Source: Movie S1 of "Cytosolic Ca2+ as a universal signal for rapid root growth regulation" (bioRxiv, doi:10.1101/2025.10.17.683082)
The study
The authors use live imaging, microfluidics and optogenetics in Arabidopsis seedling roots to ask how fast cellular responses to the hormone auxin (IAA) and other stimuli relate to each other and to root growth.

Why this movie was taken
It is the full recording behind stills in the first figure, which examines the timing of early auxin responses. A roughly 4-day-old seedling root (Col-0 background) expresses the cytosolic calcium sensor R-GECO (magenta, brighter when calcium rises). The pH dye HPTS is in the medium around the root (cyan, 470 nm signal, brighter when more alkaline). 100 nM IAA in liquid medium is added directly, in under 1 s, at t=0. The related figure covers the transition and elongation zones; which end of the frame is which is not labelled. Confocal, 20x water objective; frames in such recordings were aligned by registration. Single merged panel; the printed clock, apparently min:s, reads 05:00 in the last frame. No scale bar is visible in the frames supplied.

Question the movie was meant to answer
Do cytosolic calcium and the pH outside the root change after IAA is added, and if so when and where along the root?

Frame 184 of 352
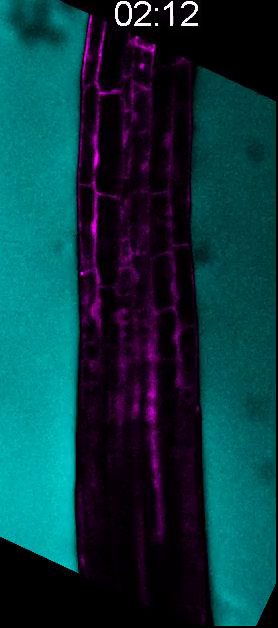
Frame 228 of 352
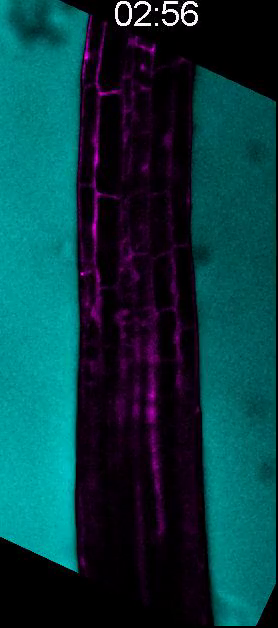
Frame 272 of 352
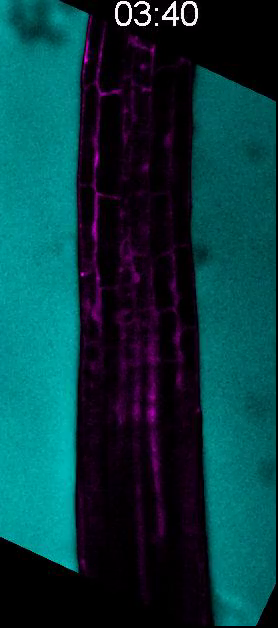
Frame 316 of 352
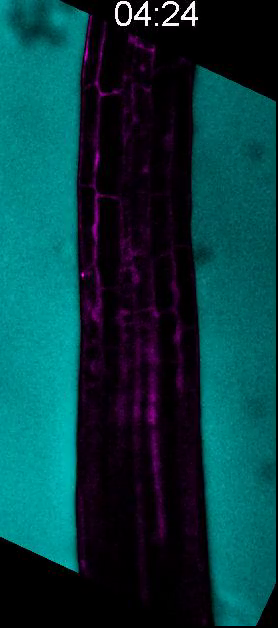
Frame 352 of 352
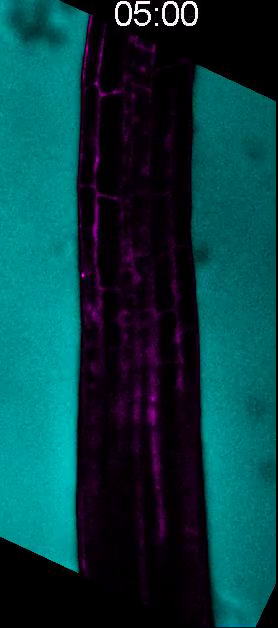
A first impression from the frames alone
A surface body loses its sensor signal as the medium beside it briefly acidifies: possible terminal death of a root-cap cell. Frames: the spot is present from the start, still visible at 3:39-3:40 and gone by 3:49; HPTS beside it falls by about a fifth at 3:42-3:48, steepest at the spot, recovers within about 15 s and is then slightly above the earlier level. Neighbours show no calcium wave. Knowledge: lateral root cap cells die by developmental programmed cell death near where elongation begins. Inference: the event may be vacuolar sap released at terminal collapse, caught by chance with extracellular pH dye; whether IAA contributed is unknown. The absence of a neighbour calcium response would suggest that this kind of lysis is silent to the epidermis.

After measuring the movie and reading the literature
Surface cell collapse with brief, probably acid, puff
In one event in one root, nearly four minutes after auxin was added, a small bright body on the root surface lost its signal within seconds, the root outline there sank by about one pixel for good, and a dim, probably acidic cloud spread from that point and cleared in about 15 seconds, as expected if one thin outer cell collapsed.

What cannot be settled comes first. This is one event in one root. Acid, cell identity, death and any part played by auxin each need a channel or control missing from the supplied files: HPTS 405, a cap marker or bright field, a viability dye, and mock-treated movies.

Lateral root cap cells are known to die on schedule where the root begins to elongate. The movie seems to catch one such collapse by chance, with a pH dye outside.

The observation holds. A compact sensor-bright body lies on the right flank, in the authors' transition zone, until 3:41. Above background it then loses more than half its signal in about seven seconds and never recovers; a second body, on the other flank, persists. HPTS beside it falls 23%, is lowest five to six seconds later and is back by about fifteen seconds. The dip is centred on the root surface about 4 pixels from the body and fades with distance roughly as from a compact source, though a simple fit leaves a third of the variance. The other flank is steady, and no other dip on this flank after frame 150 exceeds 5%.

A new measurement strengthens the case: the root outline sinks by about one pixel over 50-60 pixels and stays sunken. Four edge definitions agree, and neighbouring stretches that brightened more did not sink. An elongated thin object flattened or left.

Collapse of a surface cell, probably lateral root cap, explains this best. Acid is likely: dilution by dye-free sap would need several times an assumed cell volume, although that depends on assumed depth and linear display. Vacuolar origin is open. Against a complete match to known cap death, no clear calcium spike precedes the loss, and the published membrane retains proteins; acid quenching of R-GECO could explain both.

No calcium wave follows: 10 of 10 epidermal tiles rise by at most 2.4 counts, against 48-69 after auxin. Eight rise by 1.3-2.4, slightly above an earlier window, so a tiny response is not excluded. The record ends soon after, and the authors see a delayed calcium spike on acidification.

The paper does not mention the event; Fig. 1B skips it and plots end earlier or average. Repeats: 0 of 1 testable movies. The nearest paper opened, PMC7615778, measured acid inside dying cap cells; the dip outside, in seconds, is what remains new, and the 2014 founding paper was unread.

The deciding test: the recorded HPTS 405 channel, then a count over the eight repeats.

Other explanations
1. Intact body detaches or leaves focus (8%). For: spot vanishes, outline recedes. Against: outline lost over about 50 px, spot about 5 px; nothing seen leaving; compact halo with its own decay.
2. Debris or bubble shading (3%). For: dark blobs exist. Against: they are static; dip centred on the surface and coincident with spot loss.
3. Collapse releasing dye-free sap or a quencher, not acid (15-20%; a variant of collapse, not additional to it). For: one excitation only. Against: volume estimate, which rests on assumptions.
4. Proton efflux from living epidermis (3%). Against: loss of body and lasting outline change.
5. Registration, focus or splice artefact (1%). Against: no frame jump, left flank and texture steady, outline shift local and robust to four edge definitions.
6. IAA as trigger (cannot tell; may coexist with the main reading). For: raised Ca2+ and H+ trigger death in competent cap cells (PMC7615778). Against: one event, no mock; mounting damage or chance are as possible.

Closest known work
Nearest: PMC7615778 (Wang et al. 2024; opened, long passages). Same: lateral root cap death with Ca2+ rise, acidification, later vacuolar collapse and partial plasma-membrane permeation. Differs: pH measured in the nucleus; in the passages read, no pH measurement of the medium and no neighbour calcium. LEFT AS NEW: the seconds-scale dip of an extracellular pH dye at the moment of collapse, in one event. PMC10980337 (opened in full): commentary, no extracellular pH. PMC11530775 (opened, passages): review; vacuolar leakage acidifying cytosol assumed but unmeasured in several systems. PMC12187931 (opened, passages): laser ablation of single root cells evokes Ca2+ waves; no such wave here. PMC10414970 (opened, passages): root-surface pH profile; no cap-death account found. Fendrych et al. 2014 (Curr Biol) was not available and not read, so prior report cannot be ruled out.

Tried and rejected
A second event in Movie S1: none beyond -5% right (after frame 150) or -2.7% left; the first right-flank scan gave a meaningless -99.9% in black medium and was redone. Movie S2 patch rejected; the S2 kymographs show no other candidate. Edge shift as a side effect of brightening: tested and rejected. R-GECO redistribution along the surface: inconclusive. Spot sliding on the epidermis: about 3 px against 2, no conclusion. Brief outward edge shift at 274-279: expected from dim dye at the surface, not claimed as swelling. HPTS overshoot at the spot: shared with the whole flank, not claimed.

